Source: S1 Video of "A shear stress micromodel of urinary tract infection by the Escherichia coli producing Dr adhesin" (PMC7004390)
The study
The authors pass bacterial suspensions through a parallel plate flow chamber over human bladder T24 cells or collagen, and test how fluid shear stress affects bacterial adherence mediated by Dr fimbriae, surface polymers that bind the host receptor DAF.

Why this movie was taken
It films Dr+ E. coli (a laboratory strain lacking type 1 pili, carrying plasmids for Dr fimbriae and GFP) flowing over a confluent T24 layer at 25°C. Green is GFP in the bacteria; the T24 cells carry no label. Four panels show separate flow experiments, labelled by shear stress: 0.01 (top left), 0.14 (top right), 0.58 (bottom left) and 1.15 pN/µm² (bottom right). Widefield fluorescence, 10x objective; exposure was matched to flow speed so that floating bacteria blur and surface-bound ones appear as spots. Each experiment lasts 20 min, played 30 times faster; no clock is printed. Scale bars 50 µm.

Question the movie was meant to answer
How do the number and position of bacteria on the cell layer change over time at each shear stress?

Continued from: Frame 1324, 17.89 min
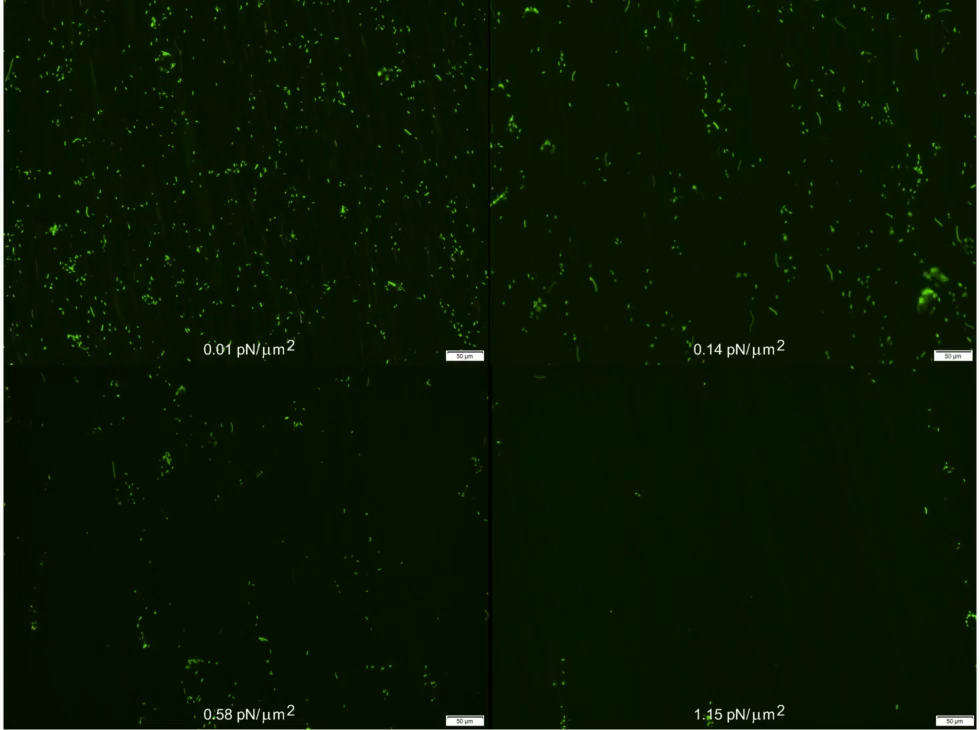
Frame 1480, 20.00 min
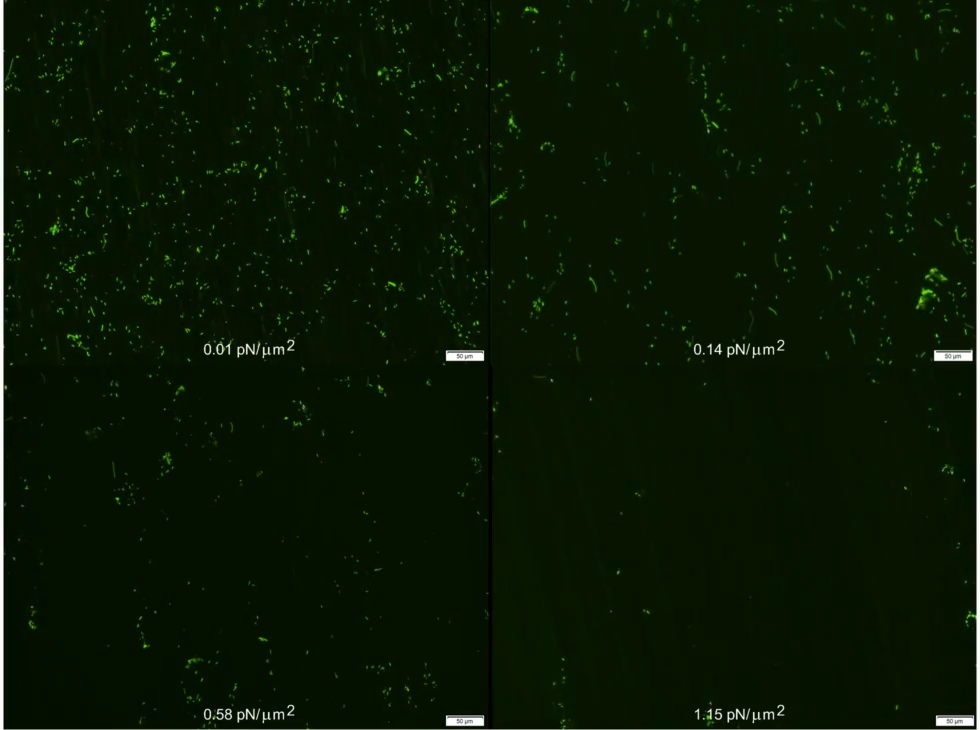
Dr+ bacteria are still colonising the layer when the experiment ends, fastest at 0.01 pN/µm², where about seventy-five cells are added across the field, and most visibly in patches at 0.14. There the recent row near the dense cluster widens from about 18.6 min into two roughly parallel rows along the flow axis. Nearby groups also gain cells, and another filamentous bacterium lodges. Shelter or contact with bound neighbours may help, but locally abundant DAF would give the same pattern.

At 0.01, bound cells largely stay put, including the bright elongated cell or clump. At 0.58, which now gains as much as 0.14, the recently surrounded bacterium keeps its neighbours as they extend into a partial ring, supporting firm capture around one T24-sized feature, while another group gathers after about 19 min. At 1.15, the edge arc and short row hold and a few single cells lodge, but one bright bacterium creeps more than 30 µm downstream and is gone by about 19.4 min, probably detached.

Final occupancy falls from roughly 700 bacteria at 0.01 through 400 at 0.14 and 200 at 0.58 to about 40 at 1.15, so in these single fields stronger flow mainly limits new capture more than it strips established groups.

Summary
Dr+ *E. coli* colonise the T24 layer when bacteria carried to its surface bind and withstand drag, probably through Dr fimbriae gripping DAF, although neither molecule is visible. At 0 min the epithelium is almost bare. By 2.80 min about a hundred bacteria have lodged at 0.01 pN/µm² and fifty at 0.14, including a dense cluster, with some twenty at 0.58 and very few at 1.15. Between 2.8 and 5.3 min, 0.14 gains fastest; 0.01 then leads again, adding 75 to 100 cells per interval to the end, while 0.14 slows to about half its pace after 7.8 min and 0.58 quickens. Recruitment is patchy: clusters and a late row at 0.14, rings and T24-sized patches at 0.58, an arc and a short row at 1.15. Most bound cells hold, but some creep downstream or pivot, and one clump at 1.15 grows and is swept off at 16.6 min. Arrival of single cells and probably clumps explains the gains; division is too slow. No layer visibly saturates.

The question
Bacterial number rises at every stress, and final occupancy falls in the order 0.01, 0.14, 0.58, 1.15: roughly 700, 400, 200 and 40 bacteria per field (compare 0.00, 2.80, 7.83, 15.38 and 20.00 min). The rise is near steady at 0.01, early then slower at 0.14, accelerating at 0.58, and small at 1.15, though most of its gain comes after 12 min. Most bound cells keep their positions, but creep depends on stress: of cells followed for more than about a minute, roughly a third to under a half shift by over 6 µm at 0.14 to 1.15, almost all downstream, whereas shifts at 0.01 are fewer and have no preferred direction. Newcomers join earlier groups well above chance at 0.14 and 0.58, much less so at 0.01. Counts are automated and merge touching cells, and each stress is one field. The paper's control movies support a Dr–DAF cause: anti-DAF-treated T24 layers keep only a few dozen bacteria after 10 min, and Dr− bacteria leave almost none on T24 cells at 1.15. In its stepped-flow movie most bacteria already bound at 0.01 stay on beyond 1.15, so flow limits capture more than it strips.

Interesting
1. *Patchy capture.* Bacteria repeatedly gather on T24-cell-sized areas, as diffuse clusters at 0.14 and as rings or arcs about 20 µm across at 0.14, 0.58 and 1.15. Rounded host cells ringed by bacteria are visible in the paper's stepped-flow movie, and a layer with structural defects collects many hundreds of bacteria at 1.15, so raised cells are the likeliest cause here; DAF-rich cells or bacterial contact remain possible. Test by staining DAF and mapping cell height beforehand, then repeating the flow on uniform collagen.

2. *Filamentous bacteria.* Long cells lodge most conspicuously at 0.14, with the longest, nearly 40 µm, at 0.01. They arrive already long, and some pivot: one at 0.14 swings over at 14.3 min, and one at 1.15 turns and then rests across the flow from 10.7 min. I am confident they attach, but not that they attach preferentially. Compare their frequency in the inflow and on the layer, and their detachment under stepped shear.

3. *Creep and clump loss.* At 1.15 a single bacterium creeps downstream for 15 min, gains company, and most of the clump is then torn away, suggesting that drag on a growing clump can outrun its bonds. Creep beside stationary neighbours fits few bonds that break and re-form, and slip bonds have been reported for Dr-bearing bacteria (PMC13608002). I am confident of downstream creep at 0.14 and above, but fast compact travellers at 0.01 are probably unbound. Track cells at higher magnification with DAF-blocking antibody, and compare strains with different fimbrial numbers.

